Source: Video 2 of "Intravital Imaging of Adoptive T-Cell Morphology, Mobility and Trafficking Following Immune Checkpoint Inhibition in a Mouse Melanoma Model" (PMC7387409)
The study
The authors set up two-photon imaging of surgically exposed skin-flap tumors in living, anaesthetised C57BL/6 mice, to follow transferred T cells with or without immune checkpoint antibodies. Tumors are subcutaneous B78ChOva-mCherry melanoma, which lacks pigment and expresses ovalbumin. Mice received ovalbumin-specific OT-I CD8+ GFP+ T cells on Day 10 and treatment from Day 13.

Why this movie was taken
It is the anti-PD-L1 monotherapy example, filmed on Day 21; companion movies show vehicle control and combined anti-CTLA-4 plus anti-PD-L1. Green: GFP+ T cells. Red: mCherry+ tumor cells. Cyan: collagen fibers by second harmonic generation, used to locate the tumor periphery. Single panel. The methods give z-stacks to about 100–120 µm depth in 5–6 µm steps, one every 30 s for about 30 min, shown as maximum projections after drift correction; the file has 36 frames without a clock or scale bar, so its exact time span and scale are uncertain.

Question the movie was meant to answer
How do the transferred T cells move, change shape and relate to tumor cells and collagen in a tumor treated with anti-PD-L1?

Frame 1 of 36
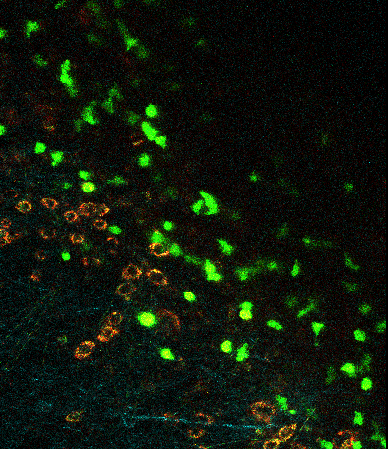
The CD8+ OT-I T cells filmed here recognise an ovalbumin peptide on MHC class I. In general, such cells crawl by actin-driven protrusion at the front and myosin contraction at the rear, and slow or round up when antigen holds them against a target. PD-1 signalling, engaged by PD-L1 on tumor or myeloid cells, dampens receptor signalling; anti-PD-L1 removes that brake. The movie asks how T cells behave at the tumor edge eight days after treatment began, though without the control it cannot assign behaviour to the antibody.

The tumor margin is already well infiltrated. Dozens of GFP+ T cells occupy a broad band beside sparse collagen fibers, so they have reached the tissue before filming starts. Their shapes are mixed: some are compact and round, as in resting or arrested cells, while others are elongated or irregular, with tapering extensions that suggest crawling. Several touch one another, and a few abut mCherry-channel cells, seen as rims around dark, probably nuclear, centers; projection through depth can mimic such contact. The rims also carry signal in the GFP channel, so some may be autofluorescent stromal cells. Similarly, mixed signal in round T cells could be spectral overlap rather than tumor uptake. Motility and killing cannot yet be judged.

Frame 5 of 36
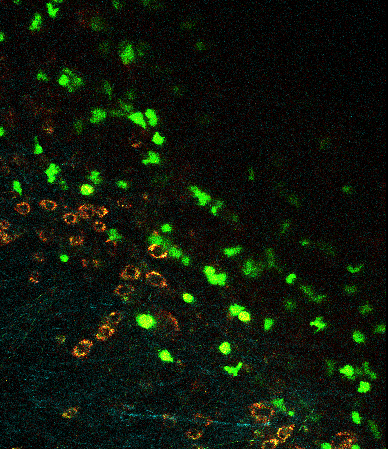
The T cells are crawling and reshaping at very different rates within one patch of tissue. Several GFP+ cells remodel their outlines between successive frames. One below the collagen-poor interior group goes from round to lobed, another near the margin stretches and then bends into a V, and a trailing process seen earlier has been drawn in. This fits actin-driven protrusion with rear contraction, though most cells net only about a body length or less, so much of the activity is probing rather than travel.

Contacts are also brief: one touching pair separates and one partner comes up beside a neighbouring T cell, while a curved cluster opens into an elongated cell and a smaller one.

By contrast, the round cells with mixed GFP and mCherry-channel signal barely move, as do the rimmed cells. Stable antigen contact could arrest them, but dying T cells or phagocytes that took up fluorescent debris would look similar. No killing is visible.

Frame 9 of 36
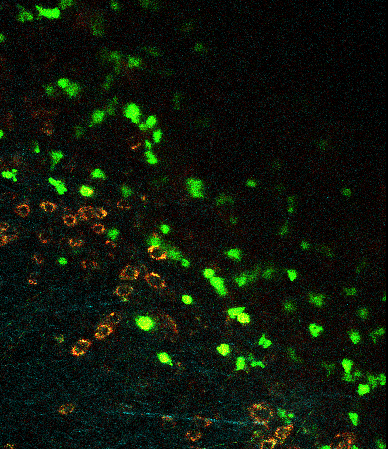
The T cells keep searching locally, and one new encounter forms step by step. The V-shaped cell near the collagen straightens, then gathers itself into a compact upright body. Meanwhile a second T cell appears beside it as a thin sliver, fills out, and closes the gap with a process pointing toward it. The newcomer probably crawled in from above or below the imaged depth, since no neighbour moved into that spot. Nearby, another cell advances about a body length toward the collagen, repeatedly recasting its lobes, as expected when protrusions compete before one wins.

Not all contacts are brief, as I suggested earlier. One T cell flattens and spreads along a stationary round cell carrying mixed signal without letting go, and another withdraws a side protrusion and elongates while still touching its round partner. Adhesion could tether them, or they may simply be crowded.

The round mixed-signal cells stay anchored. The rimmed cells stay intact, but one beside the bright collagen fiber has shifted with that fiber by about a body length since the start, relative to the T-cell band. Because fiber and cell move together, tissue layers are probably sliding past each other rather than the cell crawling. There is still no visible killing.

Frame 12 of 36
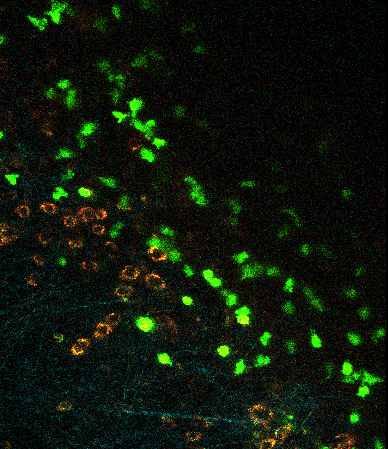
The T cells are breaking contacts as readily as they make them. In the crowded interior group, the largest GFP+ body bulges sideways, then draws out a lobed part joined only by a thin bridge. This is probably one overlapping T cell crawling off its neighbours, though a single cell with a large protrusion would look similar; nothing here establishes division. Next to a rimmed cell, a small T cell stretches and pulls away from its companions. Farther along the band, a T cell extends toward a stationary mixed-signal cell, and a separate body then lies between them, consistent with one cell leaving another.

The encounter near the collagen was short-lived: the newcomer withdraws its process, rounds up and leaves a gap. By contrast, the T cell flattened on a mixed-signal cell recompacts into a cap without letting go, which strengthens the case for adhesion over chance crowding. The mixed-signal and rimmed cells stay put and intact, so these departures do not follow any visible kill.

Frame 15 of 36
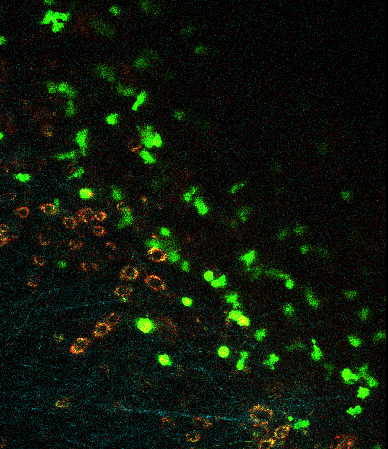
The T cells are regrouping: contacts collapse in one place and form in another. In the interior group, the chain of linked GFP+ bodies breaks up. Its upper cell draws out into a narrow rod and a side neighbour rounds up, while the lower bodies pull together into a compact clump, retracting a pointed tail as they do. That sequence fits rear contraction following a protruding front. Lower in the band, an elongated body resolves into two, probably overlapping T cells moving apart.

T cells also pass close to or behind rimmed cells. A lobed cell beside them narrows to a faint sliver over successive frames, probably slipping out of the imaged depth or behind them. Near the collagen, a T cell that had dimmed among other rimmed cells emerges from beside one of them and fills out to full brightness as it crawls away, leaving the rim intact. It is probably the cell that entered that gap from the other side. A tiny GFP+ spot stays behind in the same place, so it is a separate body, perhaps a fragment.

The T cell capping a mixed-signal cell shifts sideways and spreads again without detaching, so that attachment is durable but not rigid. The mixed-signal cells remain in place, with no visible killing.

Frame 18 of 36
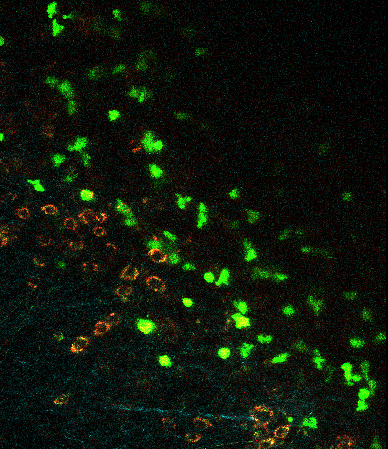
The T cells are turning local shape changes into short directed steps. In the interior group, the lower GFP+ cell peels off the clump, moves steadily away over successive frames and rounds up, leaving a clear gap, while the two bodies above stay pressed together. This suggests that the compaction I described earlier was partly overlap. Near the rimmed cells, another T cell advances about a body length with a narrow process behind it, consistent with a contracting rear (uropod) dragged by a protruding front.

Contacts also form. The narrow rod draws in its far end and ends up against its neighbour. A second T cell slides onto a small rimmed cell until its outline overlaps it and meets the T cell beyond. This could be scanning of its surface, or passage above or below.

The round mixed-signal cells remain in place, one still with its T-cell partner and now closely approached by another. They persist despite this attention, so contact here is not yet evidence of killing.

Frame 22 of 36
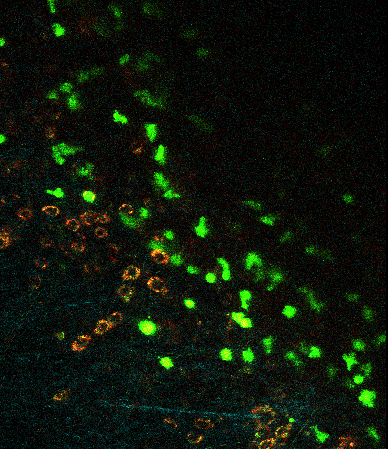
The T cells are probing one another and their surroundings, then moving on. In the interior group, the last two bodies pressed together slide apart step by step and end with a gap, so they were separate cells, and division is not needed to explain the earlier clump. Meanwhile, a lobed T cell beyond them stretches, narrows and crawls up to the cell that peeled away earlier, meeting its extending end: protrusion, then rear retraction.

The T-cell signal lying across the small rimmed cell slips off, curves beneath it as a crescent, then resolves into a crescent and a compact body, probably two cells. The rimmed cell emerges intact, which fits scanning or passage at another depth rather than a lethal attack.

Around the mixed-signal cells, one T cell extends to a round cell and draws back within a few frames, and the recent visitor to the capped cell withdraws, yet the capping T cell stays attached. Contact duration therefore varies between T cells even at similar-looking partners, perhaps because adhesion or antigen signalling differs.

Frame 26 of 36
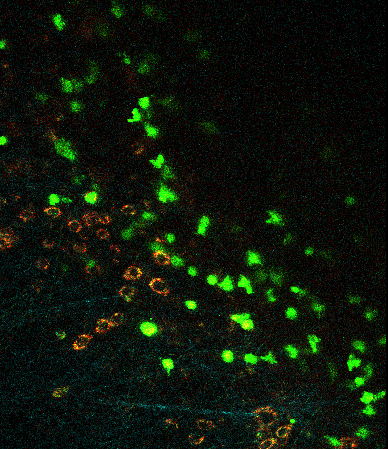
The T cells are converging as well as separating. One GFP+ cell crawls steadily, about a body length, away from the capped mixed-signal cell. It nears a T cell that draws in its long, curved process and compacts against a stationary round cell, as expected when the rear contracts after probing. Farther into the band, two slender T cells close up and overlap until they form one lobed body, perhaps at different depths. In the interior group, a neighbour advances to touch the next T cell, while a compact body resolves into a bright lobed cell and a dimmer one.

The crescent-shaped T cell keeps moving away from the small rimmed cell, which persists, so scanning or passage remains the better reading. The capping T cell, however, still holds its partner.

One mixed-signal cell near the collagen extends a short, pointed process while its body stays put. Such remodelling suggests this one is alive, perhaps an anchored T cell or a phagocyte, so mixed signal alone should not be read as dying. No killing is visible.

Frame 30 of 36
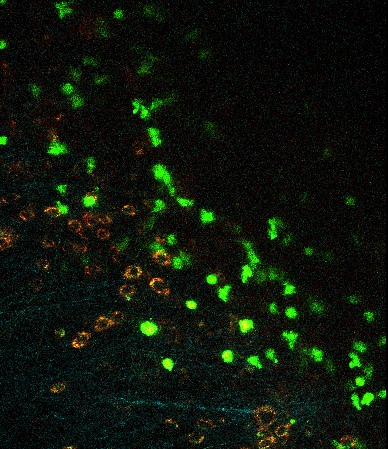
The T cells combine real travel with renewed contact-making. One GFP+ cell strings out of the lobed interior clump, detaches and crawls steadily toward the next T cell along the band, ending close to it. Those it leaves draw out a tapering process behind it. Another T cell elongates with its body almost in place, while a neighbour moves up to touch it.

Among the rimmed cells, a T cell slides across the edge of one and on past it within a few frames, leaving the rim intact. Beside these, a round body I had taken for an anchored mixed-signal cell begins to separate: its GFP shifts to one side while the mCherry-channel signal stays put as a partial rim. It is therefore probably a T cell that had been sitting over or against a rimmed cell.

The capping T cell narrows to a short projection, then disappears into one compact outline with its mixed-signal partner. It may now lie above or below; alternatively, my "cap" may have been that cell's own protrusion, which weakens the case for durable adhesion.

The mixed-signal cell near the collagen largely retracts its pointed process, supporting active remodelling by a living cell. The other mixed-signal cells and the rimmed cells persist, with no visible killing.

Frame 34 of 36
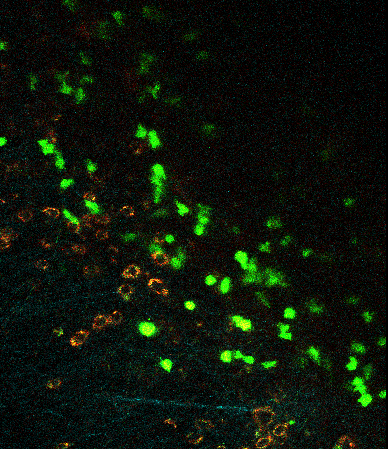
The T cells travel along the band in a relay, one moving into ground another has just left. The tapering process on the interior clump reaches the next T cell, then breaks away as a separate rod-shaped cell, so it was probably a crawling T cell rather than a tail. It advances while the cell ahead moves on to join a third. Contact-guided crawling or a shared path through the tissue could explain this; so could coincidence. Another T cell leaves the group farther in and steadily closes on its neighbour.

Among the rimmed cells, the round body that had begun to separate resolves into two cells. An elongating GFP-only T cell moves about half a body length off, and a small rimmed cell is exposed where it had rested, intact. This T cell had held that position since the first frame, so a very long pause there ended without a visible kill. It also shows that mixed signal can come from a T cell overlying another cell. Another T cell slides from one rimmed cell to the next, again leaving the first intact.

The T cell that pulled free of an anchored round cell thins into a two-lobed form and touches it again, suggesting repeated sampling. A GFP-only lobe also re-emerges beside the formerly capped cell, fitting a T cell that had been hidden above or below, though a protrusion remains possible. The other mixed-signal cells persist, with no visible killing.

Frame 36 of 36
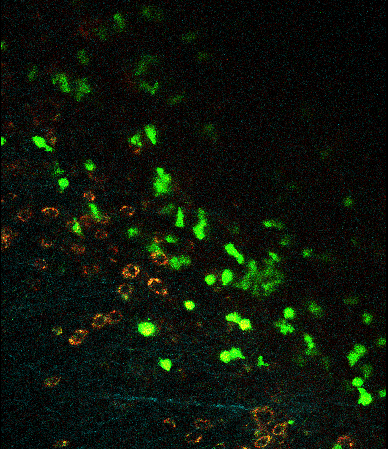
The T cells are still searching as the movie ends, with no sign of a general arrest. Among the dimmer, probably deeper T cells, a bright cell broadens, narrows into a two-lobed rod and breaks free, while the dim cells rearrange into a looser mesh. In the interior clump, a trailing body draws up into one broad mass, while a neighbour elongates and advances about half a body length.

Beside the rimmed cells, the T cell that uncovered its long-held partner stretches and opens a clear gap from it, and the partner keeps its rim. A second T cell now lies across a neighbouring rimmed cell, so its signal looks mixed, just as the first one's did.

The two-lobed T cell touching an anchored round cell gathers itself against it, as expected if the rear contracts while the front adheres. The lobe on the formerly capped cell lengthens and a waist forms between them, which favours a separate, attached T cell over the protrusion I considered at frame 30.

The remaining mixed-signal cells persist. This tumor edge therefore shows mostly local, start-and-stop scanning, with a minority of T cells travelling several body lengths, some long pauses and no visible killing. Whether anti-PD-L1 causes that pattern cannot be told from this movie alone.

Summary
CD8+ T cells search tissue by pushing out actin-driven protrusions and contracting the rear, and antigen contact can slow or hold them. In this anti-PD-L1-treated tumor, GFP+ T cells already fill a band beside the collagen at frame 1, so recruitment came before filming. Throughout, they reshape, step and exchange partners. About half of the T-cell tracks lasting 12 frames or more never leave a one-body-length circle, but about a quarter pass two. One T cell covers some 3.5 body lengths past the rimmed cells between frames 12 and 22. Another emerges from among rimmed cells and travels about three (frames 13–29). Interior clumps loosen (frames 12–22) and re-form (frame 36), and a T cell travels along the band behind another (frames 30–34).

Four round cells with mixed GFP and mCherry-channel signal stay anchored from frame 1 to 36, one mostly accompanied by a capping T cell whose separate identity is likely but not certain. A fifth comes apart after frame 28 into a GFP-only T cell and a rimmed cell it had overlain since frame 1. Most rimmed cells stay put, but some near the collagen fiber drift with it by one to three body lengths relative to the T cells, probably as tissue layers slide. T cells leave several rimmed cells intact (frames 15, 22, 31, 34). No killing is visible. At one stack every 30 s per frame, the movie would last about 18 minutes, but this is uncertain.

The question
The movie answers partly. Movement and shape are clear: many T cells alternate elongated, lobed and compact forms with short steps (frames 12, 18, 30, 36). Arrest is not limited to mixed-signal cells: about seven GFP-only cells also stay within half a body length almost throughout. Encounters with rimmed cells are often transient, but at least one apparent contact lasts about 28 frames.

The relation to tumor cells is unclear, because rimmed cells carry signal in both channels and projection merges depths. Similar cells appear in the vehicle movie, so they are not peculiar to this treatment. The lack of killing is weak evidence: in other tissues, each cytotoxic T cell killed only about 1–3 tumor cells per day (PMC7681101). T cells are sparse in the most collagen-rich area, but none is clearly seen following or blocked by a fiber. The vehicle field holds fewer GFP+ objects and the combination field more, but one field each, at uncertain scale, cannot isolate an antibody effect.

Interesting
A small round GFP+ cell on the collagen side fades almost in place, mostly between frames 12 and 22. Elsewhere in the band, a round GFP+ cell brightens in place over frames 12 to 20, more than doubling. Opposite changes favour movement in depth over bleaching, though death of the fading cell remains possible. Individual z-planes and a caspase or membrane-integrity dye would test this.

The anchored mixed-signal cells cluster on the collagen side of the mobile band. Overlap explains one of them; the others could be arrested T cells or phagocytes containing fluorescent debris. Spectral unmixing, staining for CD8 and macrophage markers, and a calcium reporter would separate these.

Dim GFP+ cells in the interior spread into a loose mesh around dark gaps by frame 36. They may surround unlabelled antigen-presenting or tumor cells, though overlap at depth is equally plausible. My confidence is low. A CD11c reporter with three-dimensional tracking would help.

